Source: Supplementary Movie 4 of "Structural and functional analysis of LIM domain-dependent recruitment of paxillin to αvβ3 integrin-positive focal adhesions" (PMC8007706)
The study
The authors express normal or mutant β3 integrin together with tagged paxillin, an adapter protein of focal adhesions, in cultured mouse NIH-3T3 fibroblasts, and ask how paxillin joins these adhesions and what it does there.

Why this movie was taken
The cell expresses the β3 VE/YA mutant, which carries a high-affinity talin-binding motif (VE) and a tyrosine-to-alanine change (YA) at a putative paxillin-binding site. The integrin carries one half of the fluorescent protein citrine (CN); mCherry-paxillin carries the other half (CC). When the halves meet they form fluorescent citrine and hold the two proteins together (bimolecular fluorescence complementation). Green is reconstituted citrine, so it marks coupled integrin and paxillin; magenta is mCherry-paxillin; overlap looks white. It is a single-panel live confocal movie of cells on a glass coverslip, in medium with serum, one frame per minute from 0 to 10 min (11 frames). Scale bar 10 µm. Companion movies show cells with GFP-tagged normal or mutant integrin and mCherry-paxillin, without this coupling.

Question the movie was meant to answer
How do the adhesions behave over 10 min, in position, shape and brightness, when paxillin is physically coupled to the mutant integrin?

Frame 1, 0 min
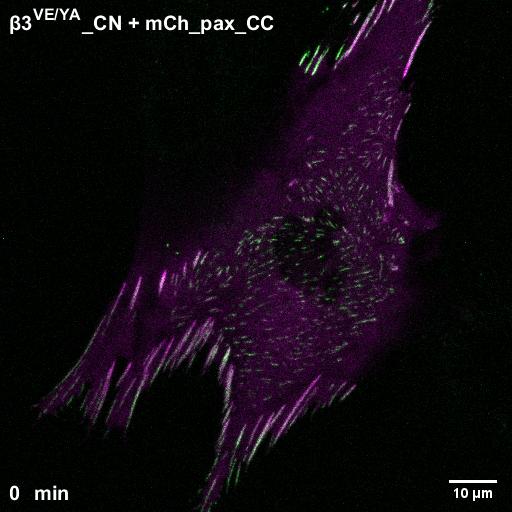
This fibroblast grips the glass through focal adhesions, where αvβ3 integrin binds serum-derived matrix such as vitronectin outside and, through talin, actin inside. Paxillin is recruited to the inner face as a scaffold for signalling proteins such as FAK, which help adhesions assemble, mature under actomyosin pull and disassemble. Here the VE change favours talin binding while YA alters the putative paxillin site, and citrine complementation, known to be essentially irreversible, restores the link artificially. The movie tests whether that forced link changes how adhesions move, reshape or turn over.

The cell is already well spread and bears two adhesion populations. Long, streak-like adhesions line the concave edges and tapering extensions, parallel to the likely pull of stress fibres. Hundreds of short adhesions cover the ventral surface, including beneath the nucleus, which shows as a paxillin-poor area. Citrine marks both, so coupled complexes are built into adhesions, and it dominates many central ones. Several peripheral adhesions are richer in mCherry-paxillin toward their cell-body ends, suggesting additional uncoupled paxillin there, perhaps on endogenous integrins or other partners. The diffuse mCherry shows a cytosolic paxillin reserve. One frame cannot tell whether the many small adhesions are newly formed or long-lived.

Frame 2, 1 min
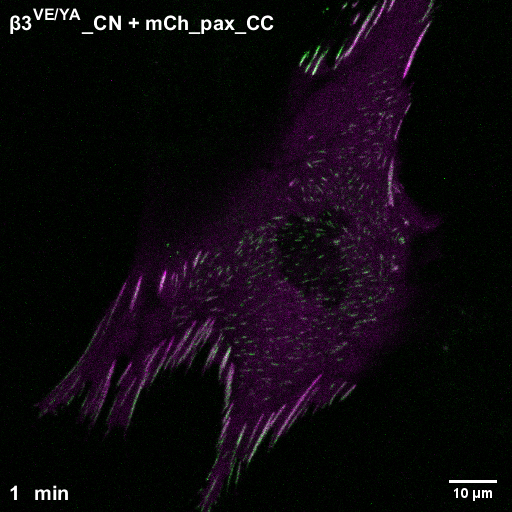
The fibroblast holds its grip almost unchanged over this minute. The long peripheral adhesions keep their position, length and orientation, and most small central adhesions, including many beneath the nucleus, can be matched one to one with those present at the start. Most of these contacts are therefore not assembling and dissolving within a minute, although one minute is too short to call them long-lived: in other NIH-3T3 cells most paxillin-marked adhesions exist for less than ten minutes, though many last longer (PMC3136503). Their fixed positions suggest that integrin-matrix bonds are holding against actomyosin pull, without detectable sliding.

Many central adhesions look fainter, but the diffuse mCherry-paxillin dims too, so bleaching or a slight focus shift is likelier than coordinated loss of coupled complexes. The thin protrusion on the cell's flank beside the nucleus, which has few adhesions, dims only as much as the rest of the cytoplasm and reaches as far as before, so it is not visibly withdrawing. One local change does stand out: a diffuse mCherry-paxillin-rich patch at the protrusion's base, near the inner end of the long flank adhesion, disappears within the minute. It was probably a transient fold or loose paxillin cluster rather than a mature adhesion, but this is a guess.

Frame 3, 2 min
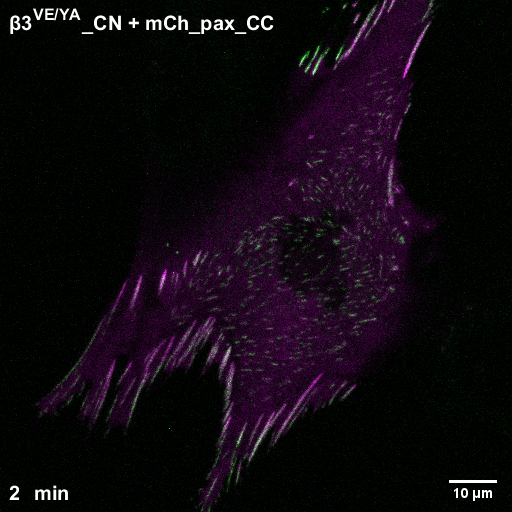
The fibroblast keeps almost the same set of adhesions for a second minute. The long bundles along the concave edges stay in place, and most short central adhesions, including those beneath the nucleus, can still be matched by position and angle. Individual coupled complexes could still exchange within these fixed outlines, because steady brightness does not reveal molecular turnover.

Citrine in many central adhesions is as distinct as a minute ago, or slightly clearer. The earlier fading therefore did not progress, which favours a small focus change over steady bleaching or adhesion disassembly.

The thin protrusion beside the nucleus, poor in adhesions, now narrows and dims slightly although the cytoplasm elsewhere does not, and the clear part of its tip lies a little closer to the cell body. This modestly supports the start of a withdrawal, probably because few integrin contacts hold it to the glass, though lifting out of focus is still possible. The well-anchored edges show no comparable retreat.

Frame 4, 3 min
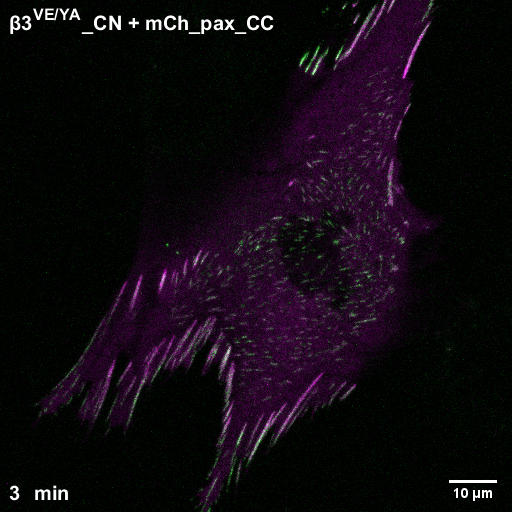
The fibroblast is still holding its existing contacts rather than replacing them, but some long adhesions have begun to creep. Compared with the start, the mCherry-paxillin-rich cell-body ends of a few of them, on the lower concave edges and the upper extension, lie about 0.3 to 0.6 µm further inward, while others have not moved. That is too slow to see in one minute, and it fits slight growth or sliding toward the presumed actomyosin pull. Most short adhesions, including those beneath the nucleus, can again be matched one to one. Coupled integrin and paxillin therefore stay in largely stable assemblies over this time, although this cell alone cannot credit the stability to the forced link.

Citrine looks slightly crisper in many adhesions under the nucleus, while their number and layout do not clearly change. The focal plane probably lies nearer the ventral membrane, so this is weak evidence for new recruitment of coupled complexes.

The adhesion-poor protrusion beside the nucleus pauses: its tip reaches about as far as a minute ago and it is no fainter relative to the cytoplasm, though it covers somewhat less area than at the start. Withdrawal, if it has begun, is not steady.

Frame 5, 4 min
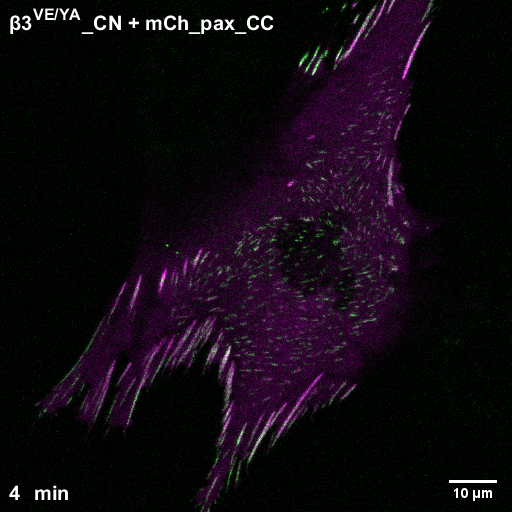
The fibroblast keeps its adhesion pattern through a fourth minute. The long peripheral adhesions show no measurable sliding or shortening within this minute, and most short ones under the nucleus and cell body can again be matched by position and angle. Their slightly crisper outlines, without a clear change in number, probably reflect focus rather than added coupled complexes.

The uneven composition of the long adhesions also persists. Several still carry extra mCherry-paxillin at their cell-body ends, while citrine is relatively stronger farther out. In U2OS and MDCK cells about 60% of adhesion paxillin is replaced within some six minutes, while the rest stays for over half an hour, mostly in the half facing the stress fibre (PMC6639384). If uncoupled paxillin behaves similarly here, the lasting gradient suggests a stable arrangement of binding sites, perhaps organised by actin pull, that is partly refilled. This movie cannot measure that exchange.

The adhesion-poor protrusion beside the nucleus loses about a quarter of its visible area, leaving a faint spot near its former tip. It fades while the cytoplasm elsewhere brightens slightly, so the thin edge is probably withdrawing or lifting off the glass rather than just dimming with the rest of the cell.

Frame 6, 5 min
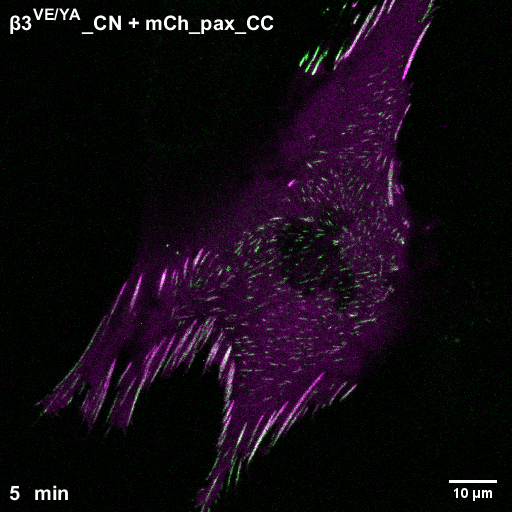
The fibroblast has now kept most of its adhesions for five minutes, so lasting attachment, rather than rapid replacement, dominates both populations. Most short adhesions beneath the nucleus and cell body match their earlier positions and angles. Several long ones keep creeping: some of their cell-body ends now lie roughly 0.5 to 0.8 µm further inward than at the start, about 0.1 µm per minute. Integrin-matrix bonds therefore hold under the presumed actomyosin pull, with only slow growth or sliding.

The main change is at the adhesion-poor protrusion, which loses more than half of its remaining visible area and leaves a small paxillin spot beyond a nearly straight cell edge. At the same time citrine, adhesion mCherry-paxillin and the diffuse mCherry all brighten by about a quarter. A focal plane closer to the glass would explain the shared brightening and could hide a protrusion lying higher, so it is not good evidence for added coupled complexes. Withdrawal of a weakly anchored edge is also likely, because its fading began before this jump.

One small contact departs from the pattern. On the flank above the nucleus, a short mCherry-paxillin-rich spot with little citrine fades slightly while its neighbours brighten. The drop is close to the noise, so it does not show loss of uncoupled paxillin.

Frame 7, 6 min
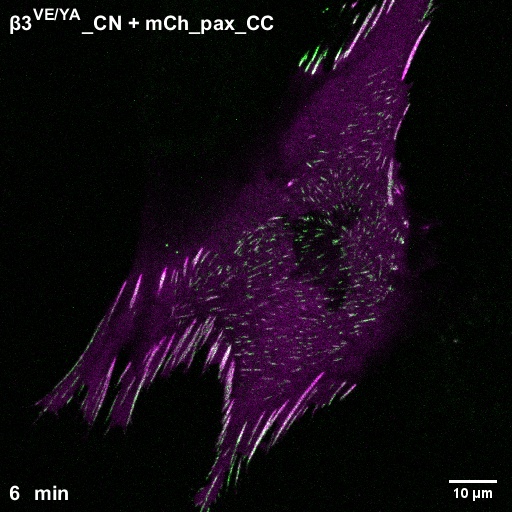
The fibroblast keeps its grip through a sixth minute, while the paxillin-poor nuclear shadow above the adhesions contracts by about a seventh and its centre shifts about 2 µm away from the broad forked extension. Cytosolic mCherry-paxillin now fills in along the side of the shadow facing that extension and along its lower part, leaving a smaller, irregular dark patch. The optical section probably now lies closer to the glass, catching more of the thin cytoplasm beneath a rounded nucleus. The crisper citrine in many short adhesions there fits this, although a slight shift or shape change of the nucleus could contribute.

Either way, the short adhesions under the shadow keep their positions and angles, so their coupled complexes stay anchored and are not dragged along. The long peripheral adhesions also show no sliding or shortening that stands out within this minute.

The paxillin-rich contact on the flank above the nucleus holds its mCherry-paxillin and gains a little citrine. Where the faded protrusion met the cell, two short mCherry-paxillin-rich, citrine-poor streaks beside the long flank adhesion are also more distinct. Much of that follows the general brightening, so local paxillin recruitment there is only a possibility.

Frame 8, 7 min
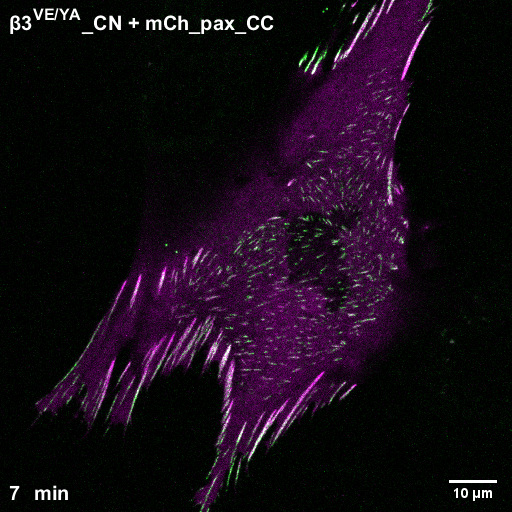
The fibroblast's adhesions stay anchored while the paxillin-poor shadow above them widens slightly, mainly toward the broad forked extension, undoing a small part of last minute's contraction. The short citrine-marked adhesions beneath it remain at least as crisp and keep their positions and angles. A plane moving away from the glass should have blurred them, so focus alone now explains the shadow less well. The nucleus may be shifting or changing shape slightly, displacing the thin layer of cytosolic mCherry-paxillin beneath it, but this is a guess. Either way, the coupled complexes are not carried along.

The long peripheral adhesions move too little within this minute to measure, so the matrix bonds appear to hold through a seventh minute.

The small contact on the flank above the nucleus is a distinct short streak, and citrine there is about twice as strong as two minutes ago, a larger gain than its mCherry-paxillin shows. Coupled complexes are therefore probably gathering in a contact that began with mostly uncoupled paxillin. Because citrine matures slowly in general, ready-made complexes are likelier to have arrived than to have formed on the spot.

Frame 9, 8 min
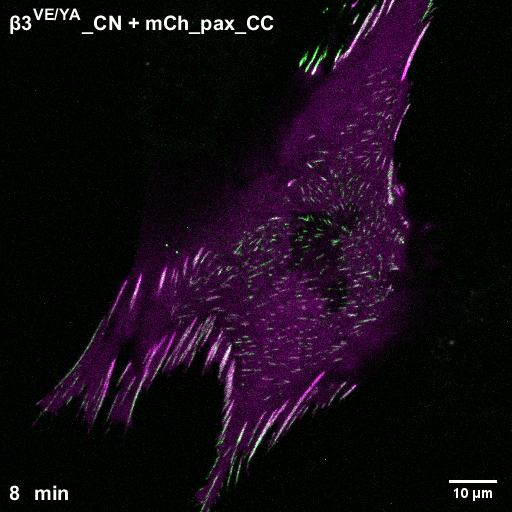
The fibroblast holds its existing contacts through an eighth minute, and neither adhesion population is visibly replaced. The long adhesions along the concave edges and in the forked extension keep their outlines, and nearly all the short ones around and beneath the nucleus match their earlier positions and angles. The mCherry-paxillin-rich ends facing the cell body also persist, so the uneven composition within long adhesions lasts even as some of those ends creep slowly inward.

The paxillin-poor shadow becomes slightly smaller again as diffuse mCherry-paxillin fills in along the side facing the forked extension. It is back where it was two minutes ago and has not returned to its position before that. A lasting small shift or reshaping of the nucleus, or of the thin cytoplasm below it, is therefore plausible, with focus adding the minute-to-minute flicker. Citrine looks a little weaker in some adhesions nearby, but their layout is unchanged and the diffuse mCherry dims with it, so this is not evidence that coupled complexes are leaving.

The flank contact above the nucleus goes against that dip: its citrine rises a little more, which supports a local gain of coupled complexes.

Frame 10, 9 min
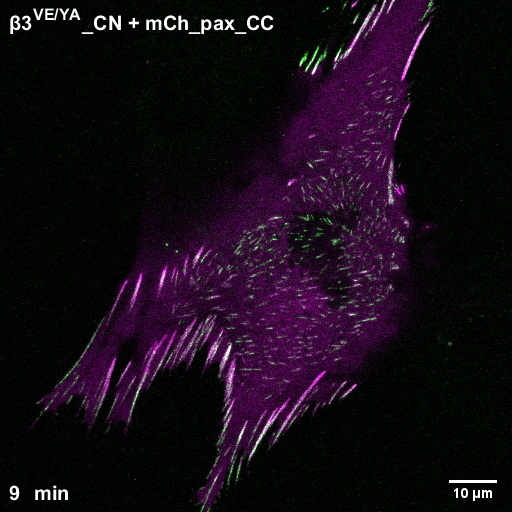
The fibroblast keeps both adhesion populations through a ninth minute, with no clear shortening or replacement. Most short adhesions around and beneath the nucleus have now lasted nearly the whole movie, so the question left open at the start is partly answered: most are persistent contacts, not short-lived nascent ones. Several long adhesions have grown or slid slightly, their cell-body ends now lying about 0.5 to 1.3 µm inward of where they began. In other cells, sustained paxillin binding and FAK signalling can promote adhesion disassembly (PMC9016114); here, holding paxillin on the integrin is at least compatible with lasting attachment. The talin-favouring VE change could also contribute, and this movie alone cannot separate the two.

Citrine is slightly crisper again in many central adhesions, reversing last minute's weakening, so that dip was not loss of coupled complexes. A thin citrine-marked streak at the outermost tip of the forked extension is also more distinct, but it was faintly present before, so focus explains it better than new adhesion growth. On the flank where the protrusion faded, the paired citrine-poor streaks are now bright in mCherry-paxillin, somewhat beyond the general brightening, which suggests modest local recruitment. The paxillin-poor shadow beneath the nucleus changes little.

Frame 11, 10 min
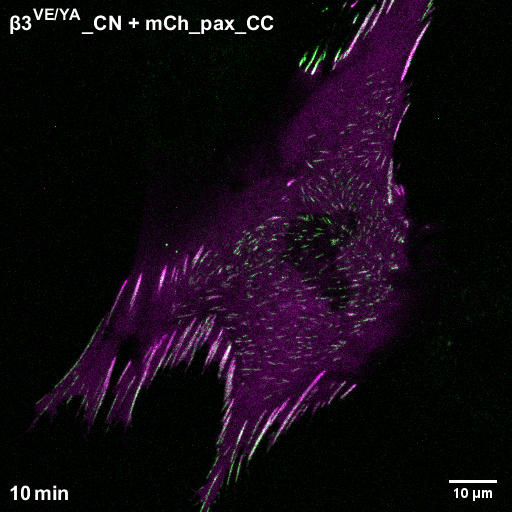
The fibroblast ends the movie on essentially the grip it began with. About 94% of the short central adhesions present at the start still have citrine at the same place, where roughly half would by chance in so dense a field. Citrine and diffuse mCherry-paxillin both weaken by about a tenth over the last minute but stay above their starting levels, so coupled complexes show no sustained loss.

The small contact on the flank above the nucleus loses about a third of its mCherry-paxillin while its citrine barely changes. Having gained citrine over the previous minutes, it now looks like an ordinary coupled adhesion, and uncoupled paxillin may have left it more freely than the locked pool; a single contact makes this weak evidence. The paxillin-poor nuclear shadow widens a little without displacing the contacts beneath it.

Over ten minutes, then, adhesions containing coupled mutant integrin and paxillin keep their place and shape, apart from a slow inward creep of about 0.5 to 1.4 µm at the cell-body ends of some long ones. In the companion cell with the same mutant uncoupled, peripheral adhesions slide by micrometres as the edges pull in, so locked paxillin probably helps hold them. With one cell of each kind, the cells' spreading state remains another explanation. Adhesion lifetimes beyond ten minutes remain unknown.

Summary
Αvβ3 integrin holds this fibroblast to the glass, with talin linking it to actin and complementation locking paxillin onto the mutant tail. From 0 to 10 min the cell kept the same layout: long adhesions along concave edges and extensions, and hundreds of short ones below, including under the nucleus. About 94% of the short central adhesions seen at 0 min still had citrine at the same place at 10 min, against roughly half expected by chance in so dense a field. Citrine dipped at 1 to 2 min, rose until 7 min and ended above its starting level. Diffuse mCherry rose with it, so focus probably explains most of this, and there was no sustained loss of coupled complexes.

Some long adhesions crept. Their cell-body ends, on the lower concave edges and both extensions, moved about 0.5 to 1.4 µm inward over ten minutes, or roughly 0.1 µm per minute. In some the outer end stayed put, suggesting growth; in others the citrine pattern shifted inward too, suggesting slow sliding, probably under actomyosin pull. The adhesion-poor flank protrusion shrank mainly between 3 and 5 min, so withdrawal is likely, with lifting out of the section possible. The nuclear shadow shifted about 2 µm between 5 and 6 min and stayed shifted, without displacing the contacts beneath it.

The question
Adhesions containing coupled paxillin are largely stable. Most keep their position and angle, short ones stay short, and long ones stay long. The exceptions are the slow inward creep of some cell-body ends and minor remodelling at the flank. Frames 0, 5 and 10 min show this best; 3 and 8 min confirm continuity.

The companion movies give a comparison. Tracked the same way, small patches of adhesions moved a median of about 0.3 µm in this cell, but about 1.8 µm in the uncoupled VE/YA cell, whose peripheral adhesions slide as its edges pull in. The values for the uncoupled normal and VE cells were about 0.9 and 1.0 µm. VE alone therefore does not readily explain the stability here, and coupling is the likelier cause. This agrees with a later review by some of the same authors, which describes paxillin-mediated rescue of unstable, rapidly sliding adhesions (PMC9016114). It remains one cell per condition, so expression level or a settled state could contribute. Many cells per condition, and a coupling control with split citrine on a protein other than paxillin, would settle it.

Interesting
Long adhesions keep mCherry-paxillin-rich cell-body ends, with citrine relatively stronger outward; several of these ends also advance inward by 10 min. Uncoupled paxillin may join where adhesions grow under tension. In other cells stably bound paxillin gathers mostly in this proximal half, where actin enters (PMC6639384). The gradient is clear, the cause a guess. FRAP of both signals, with mild myosin inhibition, would test it.

Short adhesions under the nucleus persist for ten minutes without enlarging. High talin affinity or locked paxillin may sustain integrin clusters under little force. Persistence is well supported, low force is not. Compare VE/YA with and without complementation, add blebbistatin, and image talin tension sensors.

On the flanks, paxillin-rich, citrine-poor contacts changed in two ways. One above the nucleus gained citrine from 4 to 8 min, then lost about a third of its mCherry-paxillin by 10 min while keeping citrine, as if locked complexes replaced looser paxillin. Near the faded protrusion, a pair of short streaks gained mCherry-paxillin from 3 to 9 min, somewhat beyond the general brightening, with little citrine. Confidence is low to moderate, since few contacts are involved and focus contributes. TIRF imaging with endogenous β1 and β3 labels would show which integrin is present and whether the edge truly retracts.

